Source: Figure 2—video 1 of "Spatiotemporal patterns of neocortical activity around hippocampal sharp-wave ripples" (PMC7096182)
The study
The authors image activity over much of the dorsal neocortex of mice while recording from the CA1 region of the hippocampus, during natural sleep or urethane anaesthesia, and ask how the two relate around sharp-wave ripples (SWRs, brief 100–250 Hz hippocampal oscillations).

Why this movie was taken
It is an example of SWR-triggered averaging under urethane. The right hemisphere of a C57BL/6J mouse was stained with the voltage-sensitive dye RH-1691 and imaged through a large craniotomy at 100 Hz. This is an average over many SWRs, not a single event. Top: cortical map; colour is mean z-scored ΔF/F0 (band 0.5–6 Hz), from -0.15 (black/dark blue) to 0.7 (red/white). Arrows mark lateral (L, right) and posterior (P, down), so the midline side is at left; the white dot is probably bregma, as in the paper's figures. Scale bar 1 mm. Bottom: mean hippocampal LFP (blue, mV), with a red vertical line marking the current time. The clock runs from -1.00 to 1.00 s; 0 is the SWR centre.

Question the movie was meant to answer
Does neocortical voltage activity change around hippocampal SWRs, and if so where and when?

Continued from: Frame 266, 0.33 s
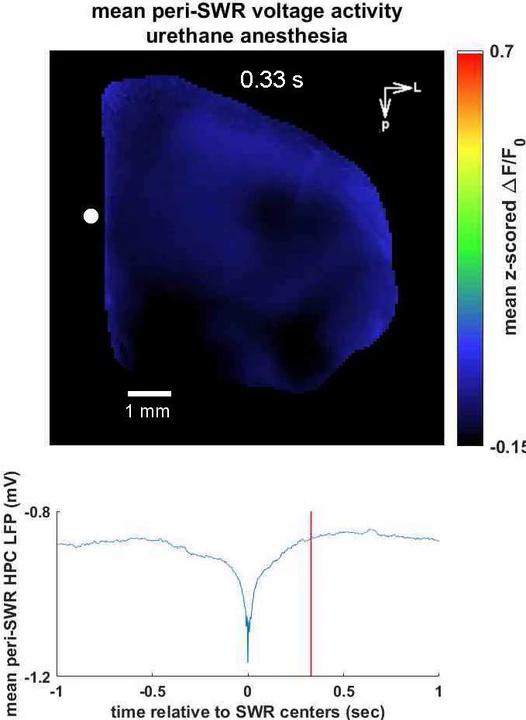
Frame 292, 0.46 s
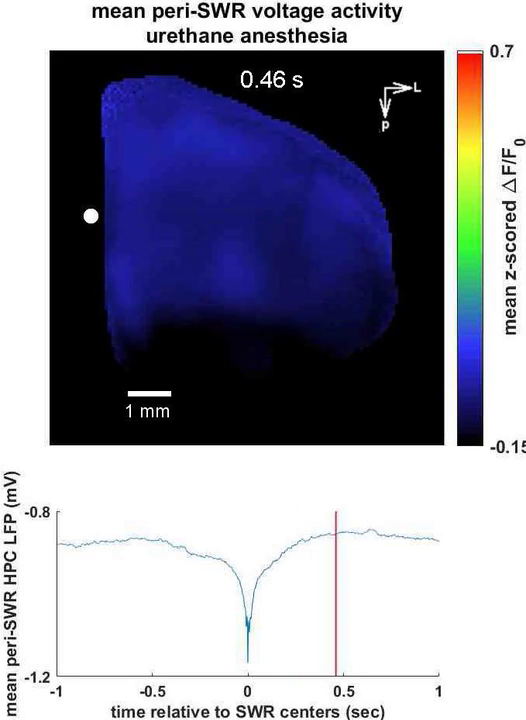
Visual cortex and its posterior neighbours now share one average hyperpolarisation, while separate sites ahead of them climb back toward zero. The posterior dips join by about 0.37 s into a clipped band along the back edge, whose front border stays nearly fixed. This looks less like a spreading wave than a regional loss of up-state drive, although clipping hides when the trough bottoms out. By 0.46 s a faint patch within it, probably visual cortex, has lifted off the floor.

The low somatosensory pocket largely fills by about 0.41 s. A probable parietal focus strengthens in place, as does a posterior midline strip, probably retrosplenial; frontal and lateral somatosensory patches follow. Part of the retrosplenial network, first into the trough, thus recovers before visual cortex, as if the slow oscillation were staggered between them. None of these sites has yet clearly passed zero, so residual averaging or filter ringing could contribute. Mean CA1 LFP is back on its plateau, with no new deflection to drive them.

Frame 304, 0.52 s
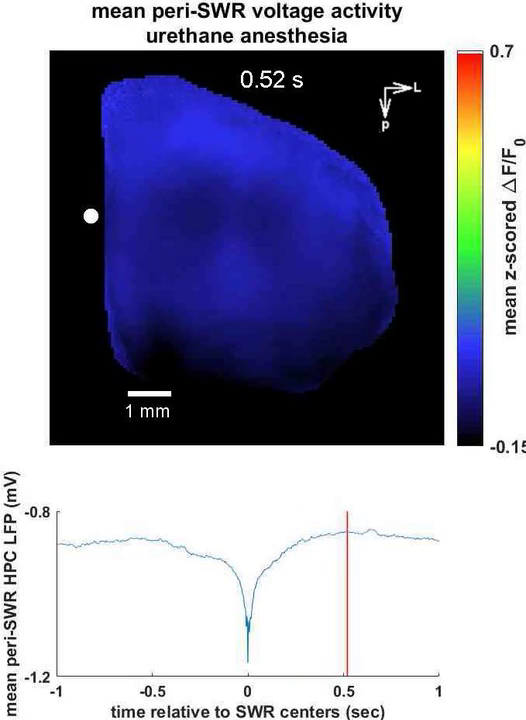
Visual cortex now leaves its average hyperpolarisation as frontal cortex gains depolarisation, so the posterior trough breaks up within about 60 ms. Probable lateral visual cortex lifts off the floor first, and tissue on both sides follows until the back edge is visible again. A clipped remnant persists in probable medial visual cortex, just lateral to the retrosplenial strip. The region thus recovers patch by patch, much as before the ripple, as if more trials were returning to the up state at different times.

Ahead of it, probable motor cortex strengthens in place to about 0.045 and joins lateral somatosensory cortex in a raised anterior band. The parietal focus peaks near 0.50 s and then blends into its surroundings, and the posterior midline strip also dims slightly. Probable hindlimb cortex stays near -0.05 to -0.06 and does not share the rise, so the recovery is not global.

These differences remain small, so imperfect averaging or filter ringing could still explain them. The mean CA1 LFP stays on its plateau, with no visible hippocampal trigger.

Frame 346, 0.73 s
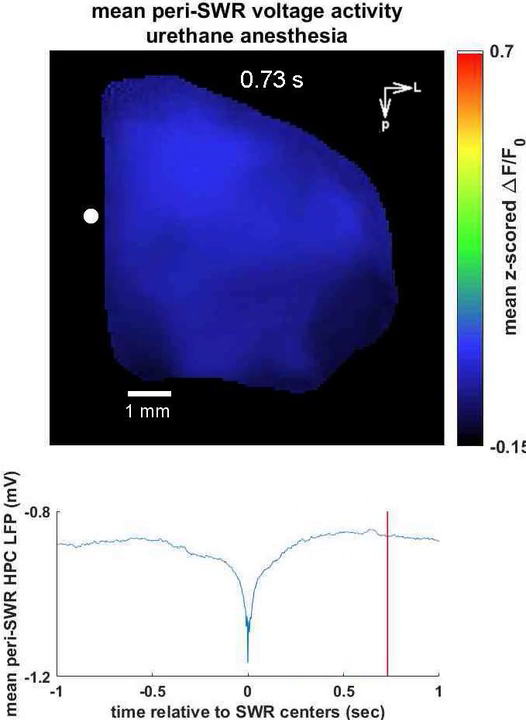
Frontal and lateral somatosensory cortex gain depolarisation first, and by 0.73 s central cortex has joined them, so a weak average up state now spans much of the front half. Probable motor cortex strengthens until about 0.62-0.66 s, then its raised zone broadens backward as the anterior rim dims. Behind it, the hindlimb low spreads into a central band by 0.59 s and shifts toward parietal cortex. A separate pocket in probable somatosensory cortex deepens by 0.66 s, and both fill by 0.73 s.

A slow wave moving backward from frontal cortex could contribute here, more plausibly than before the ripple. However, visual cortex lifts near zero by 0.59 s, ahead of that filling, and posterolateral cortex sinks from about 0.66 s, so regional timing still matters.

These shifts stay small and far from the ripple, so residual averaging remains plausible. The mean CA1 LFP shows only a slight bump near 0.65 s, too small to explain them convincingly.

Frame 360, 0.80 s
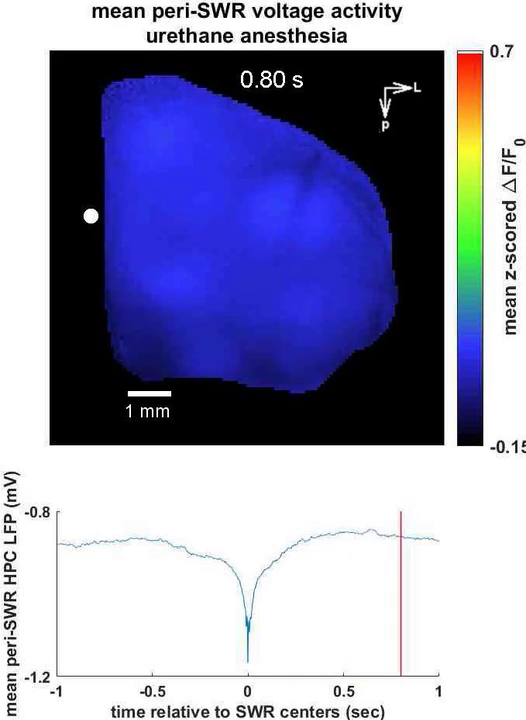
Depolarisation now rises at separate sites across most of the hemisphere, leaving mainly the posterior rim behind. Lateral somatosensory cortex strengthens in place from about 0.75 s. Its focus looks double, but the thin dark line through it is probably a blood vessel, so this may be one active region. A probable parietal focus emerges by about 0.76 s and sharpens. Posterolateral cortex, low at 0.73 s, refills by about 0.78 s and then gains a weak focus of its own.

Probable motor cortex keeps strengthening, but its peak now lies further anteromedially, at about 0.075, the highest on the map. That weakens the backward-wave suggestion; regional return of up-state drive, perhaps helped by reciprocal somatosensory–parietal connections, fits better. The posteromedial corner and part of the back edge, probably lateral visual cortex, stay low.

All these foci are only slightly above zero, so residual averaging remains plausible, and the mean CA1 LFP is essentially flat, giving no sign of a hippocampal trigger.

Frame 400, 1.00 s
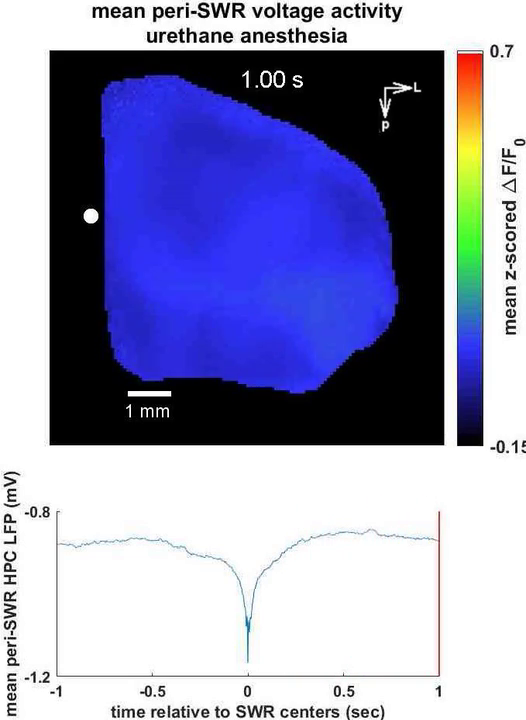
Posterolateral cortex, possibly auditory or temporal association areas, becomes the main site of average depolarisation. Its focus holds almost in place at about 0.04 until roughly 0.93 s, then doubles while extending medially and forward to join parietal and central somatosensory cortex by 1.00 s, when it stands at roughly 0.09. Before that, the somatosensory and parietal foci fade to about half by 0.90 s and motor cortex dims more slowly. A small low pocket between them, probably in medial somatosensory cortex, is deepest near 0.90 s and then fills, and most of the low posterior rim lifts by the end. Regional up-state drive, with local spread later, fits this better than a single wave.

The late rise is far below the peak above 0.7 near the ripple, and the mean CA1 LFP is nearly flat, so residual averaging remains plausible. Overall, this example shows cortical voltage changing around ripples, most strongly in probable retrosplenial and medial visual cortex. Build-up begins before the ripple and peaks near its centre, but timing alone cannot establish which structure drives the other.

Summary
Neocortex and CA1 are recurrent networks linked through entorhinal and retrosplenial routes, among others; under urethane, cortex is known to alternate between up and down states. Averaged around SWRs, cortical voltage was nearly uniform at -1.00 s. Posterior cortex then sank, broadest near -0.5 s, while somatosensory and motor areas rose slightly, to about 0.12. Posterior cortex recovered regionally from about -0.4 s. Posteromedial cortex, probably retrosplenial with medial visual, and posterolateral cortex rose at separate sites but almost in step, then joined by -0.09 s while frontolateral cortex stayed low. The posteromedial focus exceeded 0.7 by 0.01 s, just after the CA1 trough, while the lateral focus, by then in probable lateral visual cortex, reached about 0.46. Midline cortex was in a trough by 0.14 s; somatosensory cortex bottomed near 0.25 s, and visual cortex sank by 0.33 s. Weak, patchy depolarisation, at most about 0.1, returned by 1.00 s. Probably, ripples tend to coincide with a posterior up state, with local recruitment and perhaps hippocampal output enlarging the retrosplenial response.

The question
Yes for this example: neocortical voltage changes around SWRs. The movie answers where and when fairly clearly, but cause only partly. Near-uniform voltage at -1.00 s gives way to a posterior trough and then a steady posterior rise, strong by -0.09 s and peaking at 0.01-0.02 s in probable retrosplenial and medial visual cortex; frontolateral cortex stays low. The rise is already clear at -0.19 s, while mean CA1 LFP remains on its shallow shelf, so cortical build-up appears to begin before the steep hippocampal deflection. Posterior cortex is low at 0.33 s. Filtering can smear onset and add side troughs, averaging hides individual events, and one mouse without variability cannot establish generality or direction of influence. The study's companion glutamate averages, under urethane and in sleep, also show posterior and midline activation around the ripple with frontolateral cortex low, which supports the broad pattern but not its cause.

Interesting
1. Frontolateral cortex falls from about 0.1 to -0.08 between -0.4 and -0.12 s, as posterior cortex recovers and rises, and dips again to -0.1 at the posterior peak. Ripples may favour a regional rather than global up state, or frontal drive may be withdrawn. The opposition is clear, and similar in the companion averages; its cause is not. Unfiltered single trials with laminar recordings in both regions could test this.

2. Posteromedial and posterolateral foci rise almost in step before tissue between them fills in (-0.25 to -0.09 s). Shared input could start both, with local connections bridging the gap. I am moderately confident in the order. Silencing intervening visual cortex or either focus, while imaging single events, would test recruitment.

3. Probable retrosplenial cortex surges highest, and the midline just in front of that focus reaches a trough by 0.14 s, well before visual cortex, although its peak was no larger than visual cortex's. Filter undershoot can account for much of the trough's depth, but not readily for that order. Recruited inhibition, as in sleeping mice, where some retrosplenial interneurons fire more just after ripples (PMC7007963), or an earlier down state could explain it. The companion glutamate averages also lose midline signal first, so reduced excitatory drive may contribute. The study's single-versus-bundled ripple movie shows posterior depolarisation lasting about 0.1 s longer after bundled ripples, so late residue here may come partly from such events. My confidence is moderate in the early fall and low in its mechanism. Unfiltered data, interneuron recordings and ripple-timed subicular silencing would help separate these.

